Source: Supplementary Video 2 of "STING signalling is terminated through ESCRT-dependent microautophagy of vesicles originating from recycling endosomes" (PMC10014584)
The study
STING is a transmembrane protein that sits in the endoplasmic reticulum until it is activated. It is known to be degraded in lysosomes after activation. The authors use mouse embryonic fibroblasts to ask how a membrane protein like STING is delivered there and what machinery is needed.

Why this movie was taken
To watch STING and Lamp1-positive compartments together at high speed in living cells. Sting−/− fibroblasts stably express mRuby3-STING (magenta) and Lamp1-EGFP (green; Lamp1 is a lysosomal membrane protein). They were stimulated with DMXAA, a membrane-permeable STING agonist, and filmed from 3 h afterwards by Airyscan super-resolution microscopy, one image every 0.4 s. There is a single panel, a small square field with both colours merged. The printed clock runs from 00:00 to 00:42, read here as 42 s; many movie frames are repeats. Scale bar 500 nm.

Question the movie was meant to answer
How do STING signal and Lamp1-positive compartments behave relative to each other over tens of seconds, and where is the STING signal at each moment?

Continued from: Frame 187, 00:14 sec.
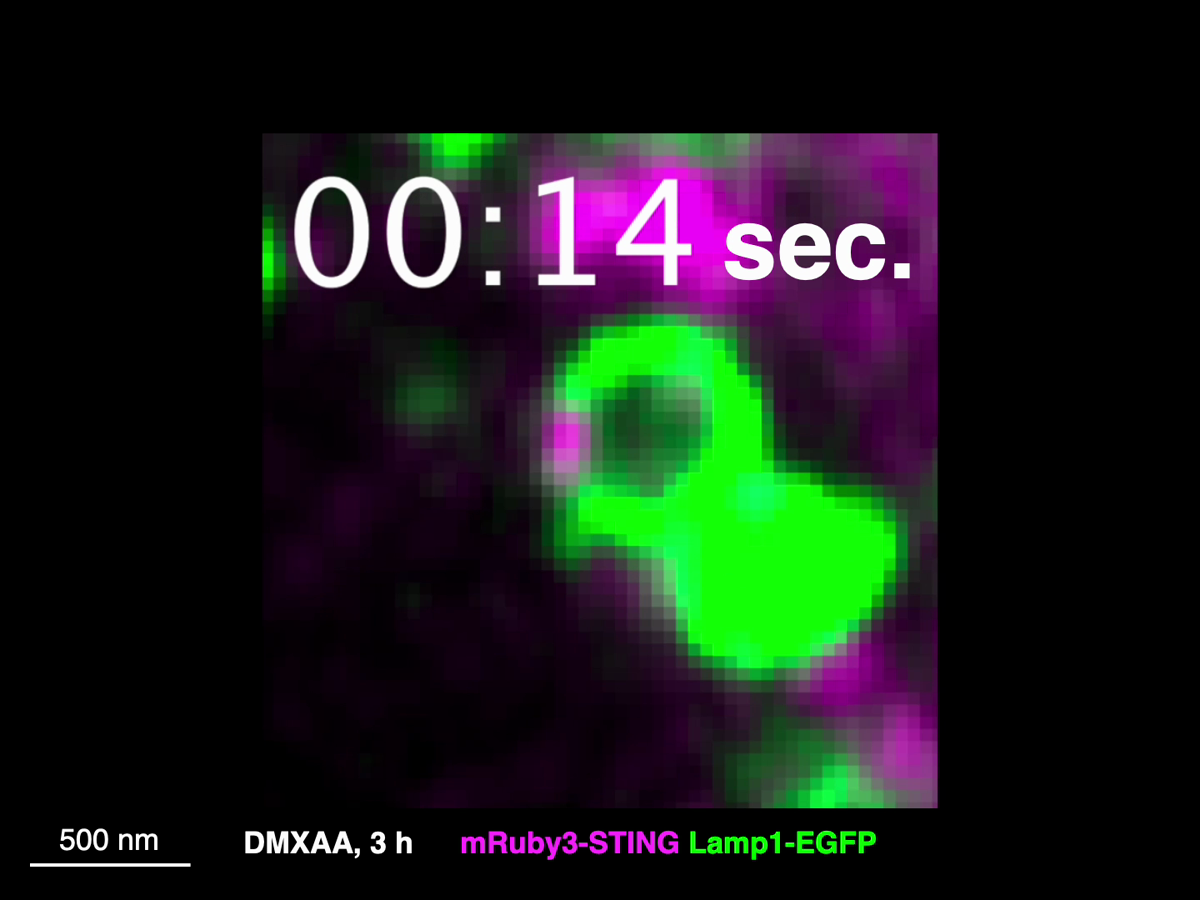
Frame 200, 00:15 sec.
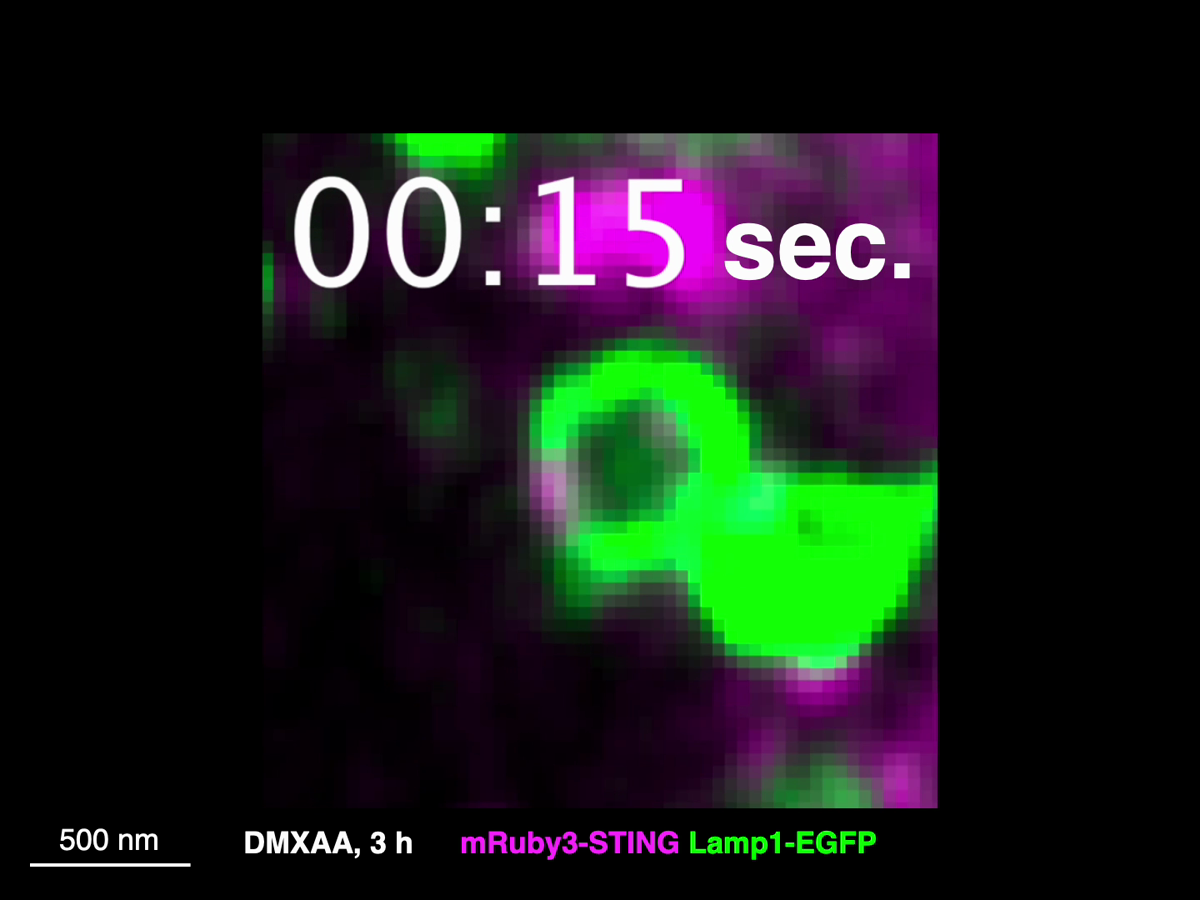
The weak STING patch inside the ring-shaped lysosome, against the rim roughly opposite the cap, becomes brighter and is clearest just after 14 s. It then overlaps Lamp1 and weakens, but is still present at 15 s. This could be STING-bearing material inside the lumen or a patch in the limiting membrane, but a vesicle passing above or below would look similar. The cap is still strong as the patch brightens, so wholesale transfer of the cap is unlikely. The cap then thins and pales while staying in the gap, as its lysosome shifts about 100 nm and cap and gap move another 15 to 20° around it. STING does not visibly bridge the rim between the two sites, so free mixing still lacks support.

The second lysosome stretches away into a pointed corner but keeps its broad contact with the first, consistent with motor pulling. A STING punctum at its outer edge brightens, overlaps Lamp1 along the contact, then weakens without entering. This again suggests transient contact or focal movement, not uptake.

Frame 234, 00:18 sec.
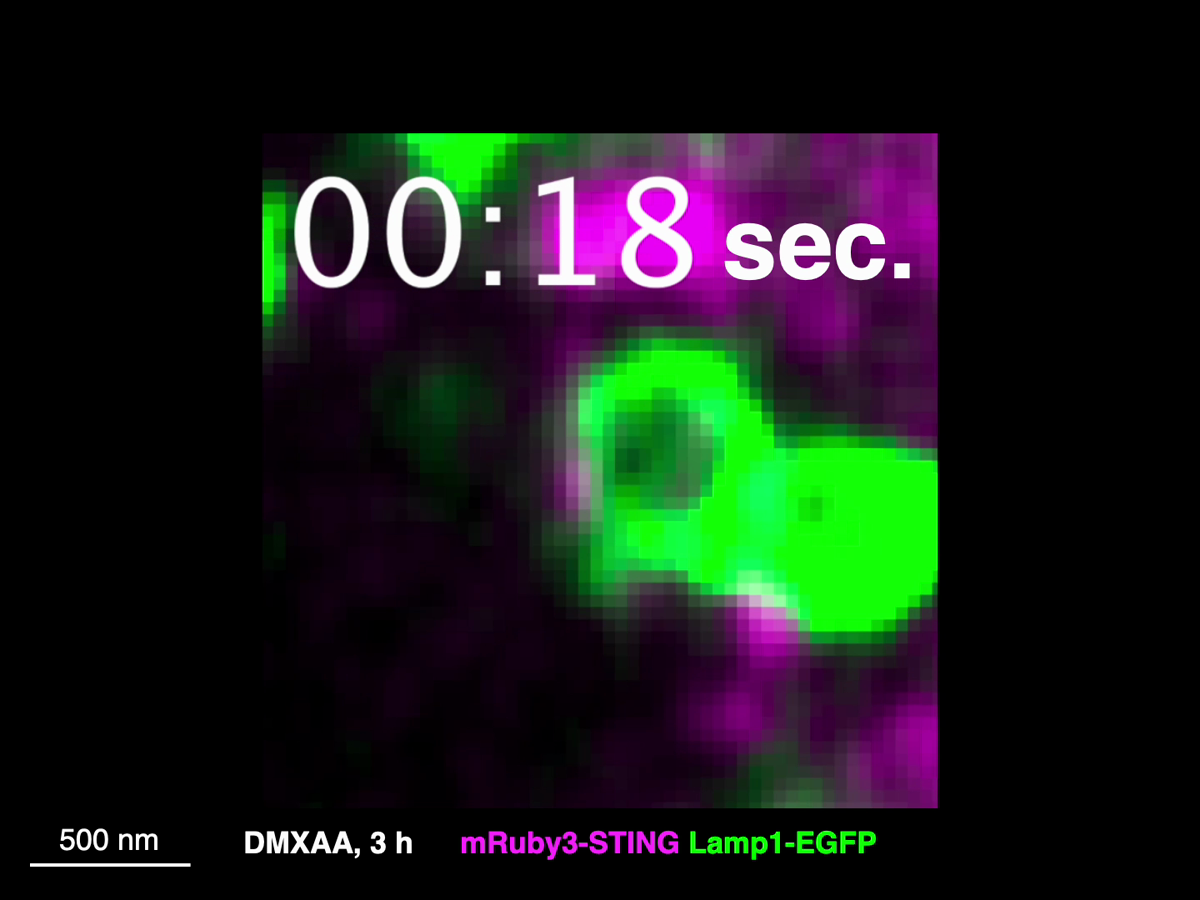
STING persists at the second site inside the ring-shaped lysosome. The patch holds along the inner face of the rim opposite the cap, broadens into the lumen and is clearest near 17 s, then weakens as it moves lower by 18 s. Staying with the lysosome this long makes a passing vesicle less likely and favours lumenal STING material, perhaps taken in earlier, though STING above or below the lumen remains possible.

The cap goes the other way: by 18 s Lamp1 runs almost continuously along its lumenal side, leaving thin STING outside the rim. It therefore has not been taken in during this interval; either the lysosome turned or the membrane closed beneath it.

The second STING punctum slides over 200 nm, mostly after about 17 s, to the notch where the lysosomes meet. It overlaps Lamp1 at its contact edge but stays compact and mostly outside, consistent with a mobile tether rather than fusion.

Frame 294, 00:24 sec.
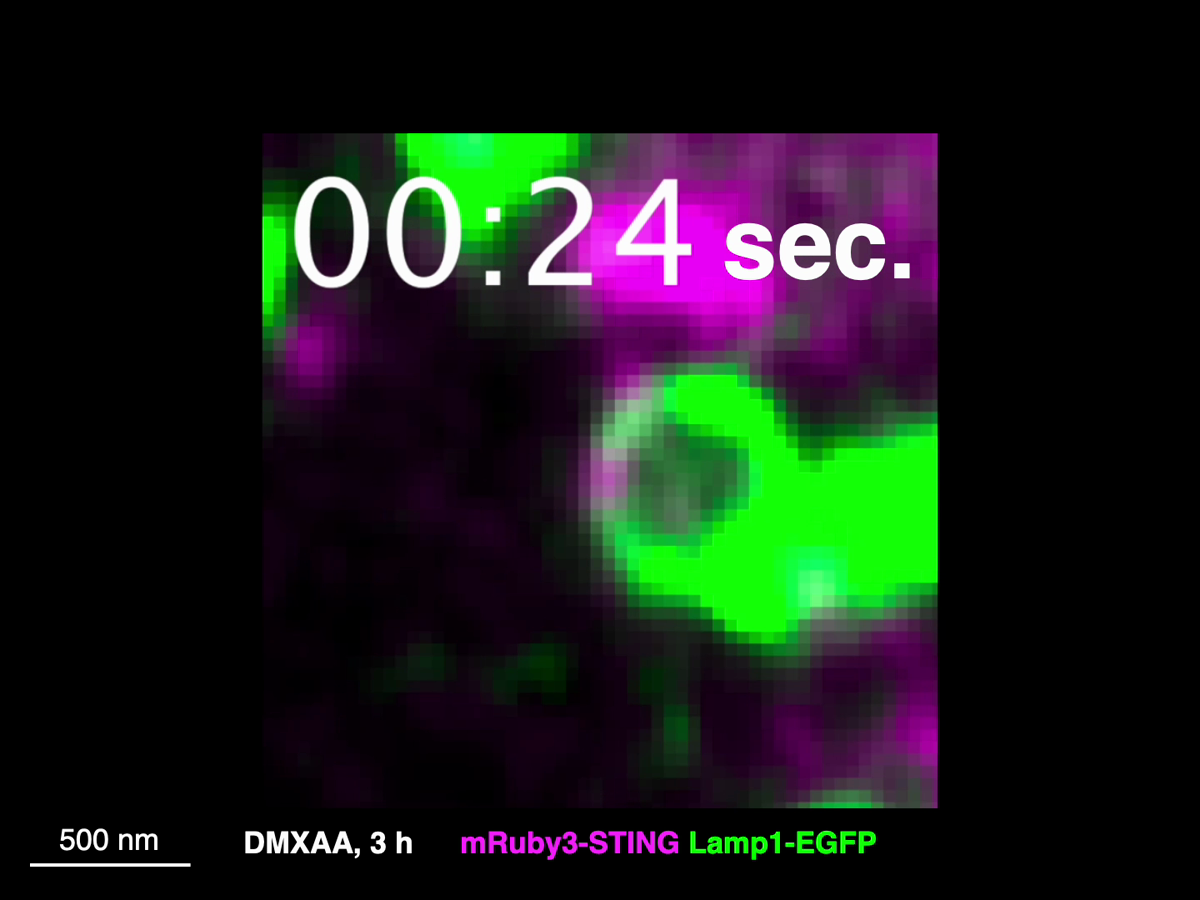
The second STING punctum dims and two STING signals converge at the notch between the lysosomes. Between 19 and 22 s the punctum settles into a small hollow in the Lamp1 edge. A weaker STING spot, present for many seconds at the contact between the two lysosomes, stays separate from it until nearly 24 s while moving down toward it. By 24 s only one compact pale spot of both markers remains, just inside the Lamp1 edge, and weak STING lies outside. The punctum could have been drawn in, but the spot is at least as easily the contact signal sliding downward as the punctum fades out of focus, so this is no more than a hint of engulfment.

The cap stays attached but remains on the outer side: it stretches thinly along the rim near 21 s, then gathers again. By 24 s STING lies in line with a pale, weakened stretch of rim, so the Lamp1 layer beneath it at 18 s was not a lasting closure. Weak STING persists inside the ring, shifting and spreading across the lumen, as mobile lumenal material would, while the rest of the rim shows no visible filling.

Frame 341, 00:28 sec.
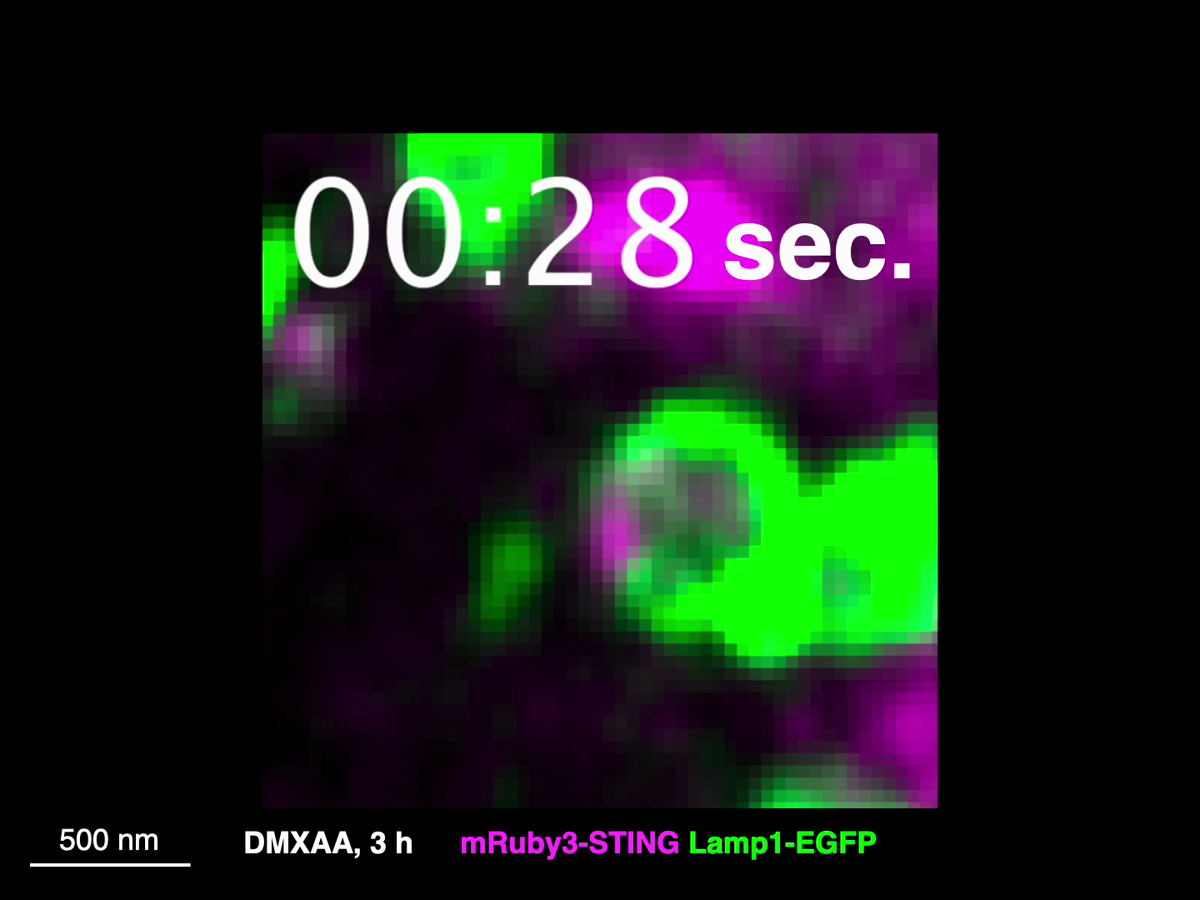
The pale STING spot at the second lysosome now looks enclosed, though its origin is uncertain. The Lamp1 edge that was still indented just after 24 s is continuous beneath the spot by about 25 s, and the spot then stays inside, slightly deeper and fading. By 28 s a small hollow, weaker in Lamp1, opens at about the same place and holds STING about as faint as that in the ring's lumen. A vesicle taken in whole, with membrane resealing behind it, would explain this order of events. The older STING signal at the contact between the lysosomes, carried inward as they shift, would explain it too, and the hollow may simply reveal STING that bright Lamp1 had hidden.

The cap meanwhile thins along the rim, then gathers at the gap, more lumen-facing by 28 s. Similar reversals earlier make this no proof of entry. Weak STING keeps shifting within the lumen, consistent with mobile contents. A small Lamp1 vesicle lingers beside the ring near 27 s, then runs past at roughly 1 µm/s, probably motor-driven, without joining it.

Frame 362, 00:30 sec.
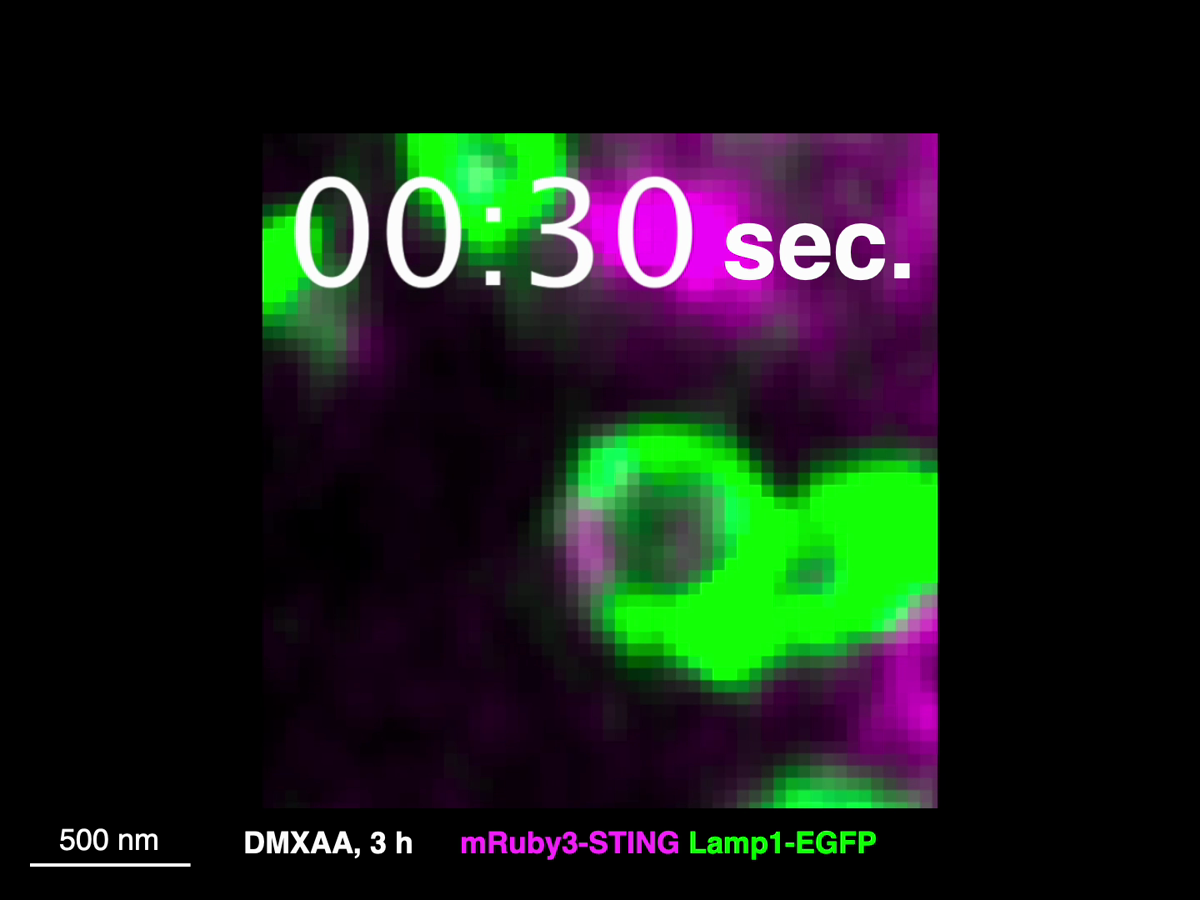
The STING cap stays held at the gap without moving inward, even as the ring-shaped lysosome shifts by about 100 nm late in this interval. The lumen-facing position at 28 s does not last. STING stretches up along the rim and overlaps the upper Lamp1 arm around 29 s, then that overlap becomes mostly Lamp1. By 30 s a smaller, paler cap lies toward the outside, with weak Lamp1 on its lumenal side. Rocking through focus or reversible folding still explains this better than uptake.

Weak STING inside the ring keeps changing shape, often near the rim opposite the cap, consistent with mobile lumenal contents, though STING above or below remains possible.

The second lysosome's hollow persists and changes shape, and weak STING stays at its site through 30 s, no brighter than in the ring's lumen and without resolving into a bright punctum. It may be existing lumen or a space between the lysosomes, so engulfment remains unconfirmed. Another STING-rich structure now presses against that lysosome's outer edge, overlapping Lamp1 only along the contact, probably a new docking or a chance encounter.

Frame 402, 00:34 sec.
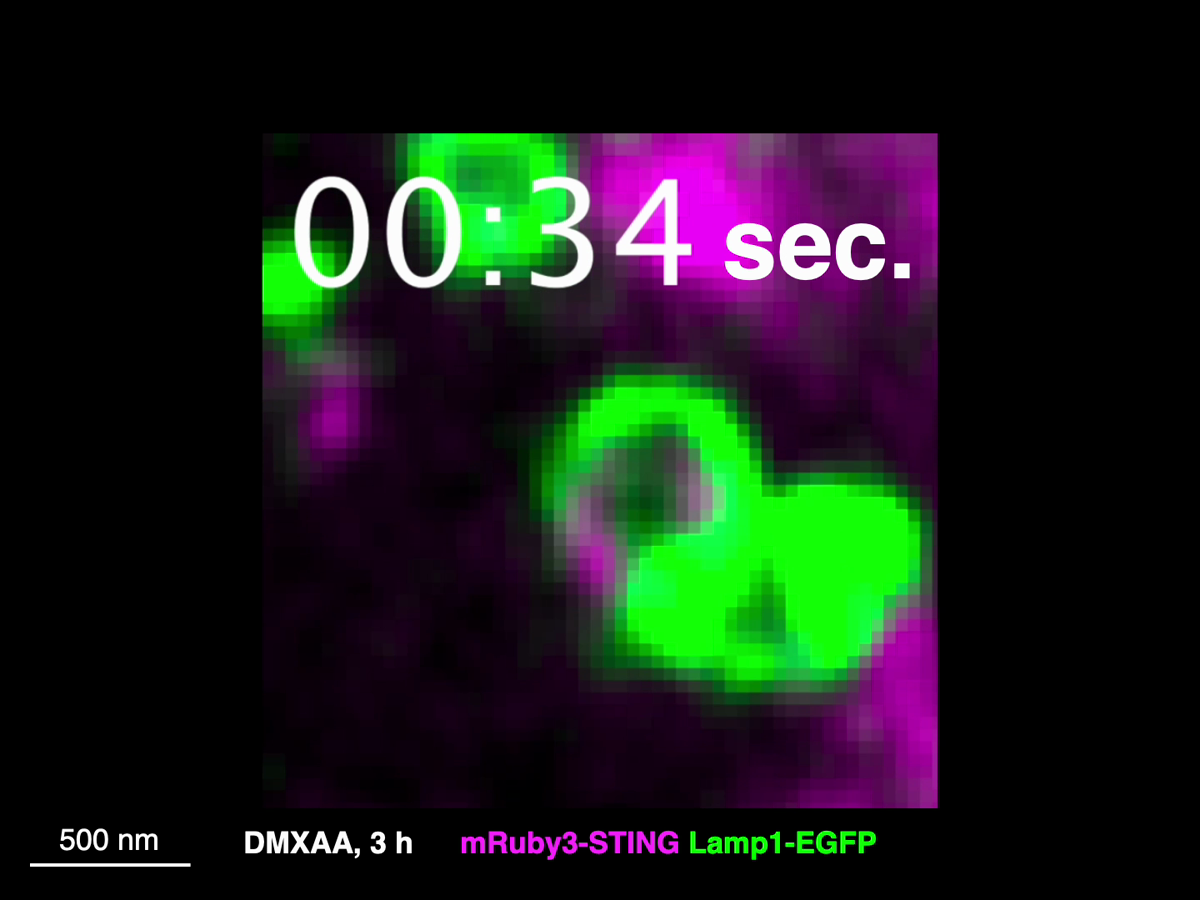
The STING cap stays at the rim opening as the ring-shaped lysosome shifts and probably turns. Around 32 s STING stretches thinly along the rim, overlapping Lamp1, then regathers near the lower Lamp1 arm. By 34 s the ring's top has moved about 150 nm, mostly before 33 s, and the upper Lamp1 arm reaches further down. The cap has moved some 40° down the rim, again without entry or spread around it, which brings it closer to the second lysosome.

Inside, the STING patch is diffuse at 32 s, then becomes distinct against the inner rim opposite the cap and persists there. Mobile lumenal material settling against the membrane fits, although a limiting-membrane patch or overlap in depth could look similar.

The hollow beside the ring lengthens into a slit and loses its weak STING by 33 s, then becomes a wedge as the second lysosome swings inward. It may therefore be a cleft between lysosomes rather than lumen, leaving the earlier spot's fate unresolved. The STING-rich structure outside loses its strong overlap with Lamp1, supporting transient contact.

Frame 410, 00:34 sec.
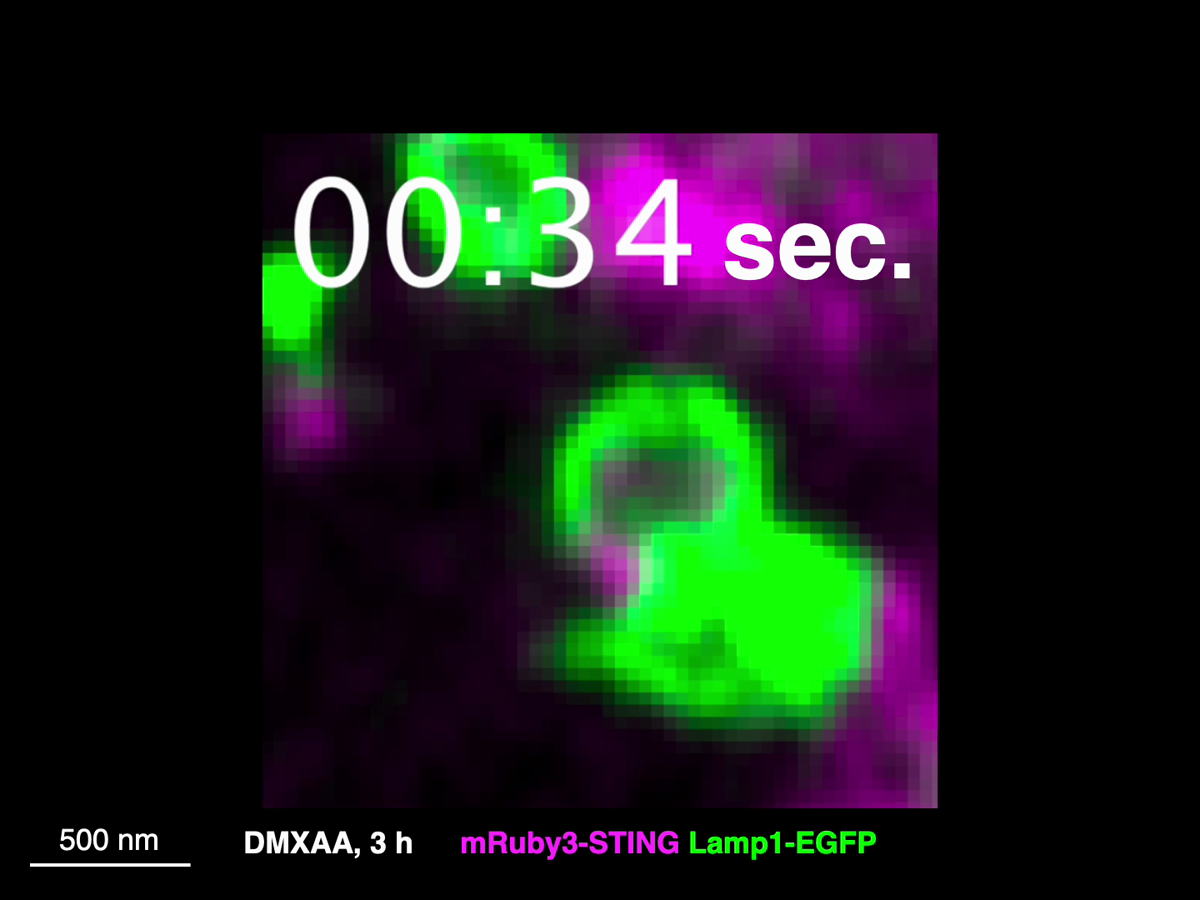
Lamp1 membrane now flanks the STING cap on both sides, leaving it in a pocket open toward the cytoplasm. In under a second the ring's upper Lamp1 arm extends down to the cap, while the second lysosome swings round the ring toward the cap and pushes a blunt projection outward beneath it. STING shifts less than 100 nm, regathers into a compact spot and overlaps Lamp1 on its inner edge. This geometry would suit membrane folding around a vesicle, but earlier folds reversed, the outer face remains open, and one wall of the pocket belongs to the neighbour.

Inside the ring, the STING patch weakens at the rim opposite the cap and spreads across the lumen. That weakens a fixed membrane patch and favours mobile contents, although STING above or below is still possible.

The second lysosome's wedge contracts to a small, fading hollow as its lobes come together, leaving cleft versus lumen unresolved. Its outer edge retreats by roughly 100 nm, yet STING still borders it with thin overlap, so that contact may be more persistent than I suggested.

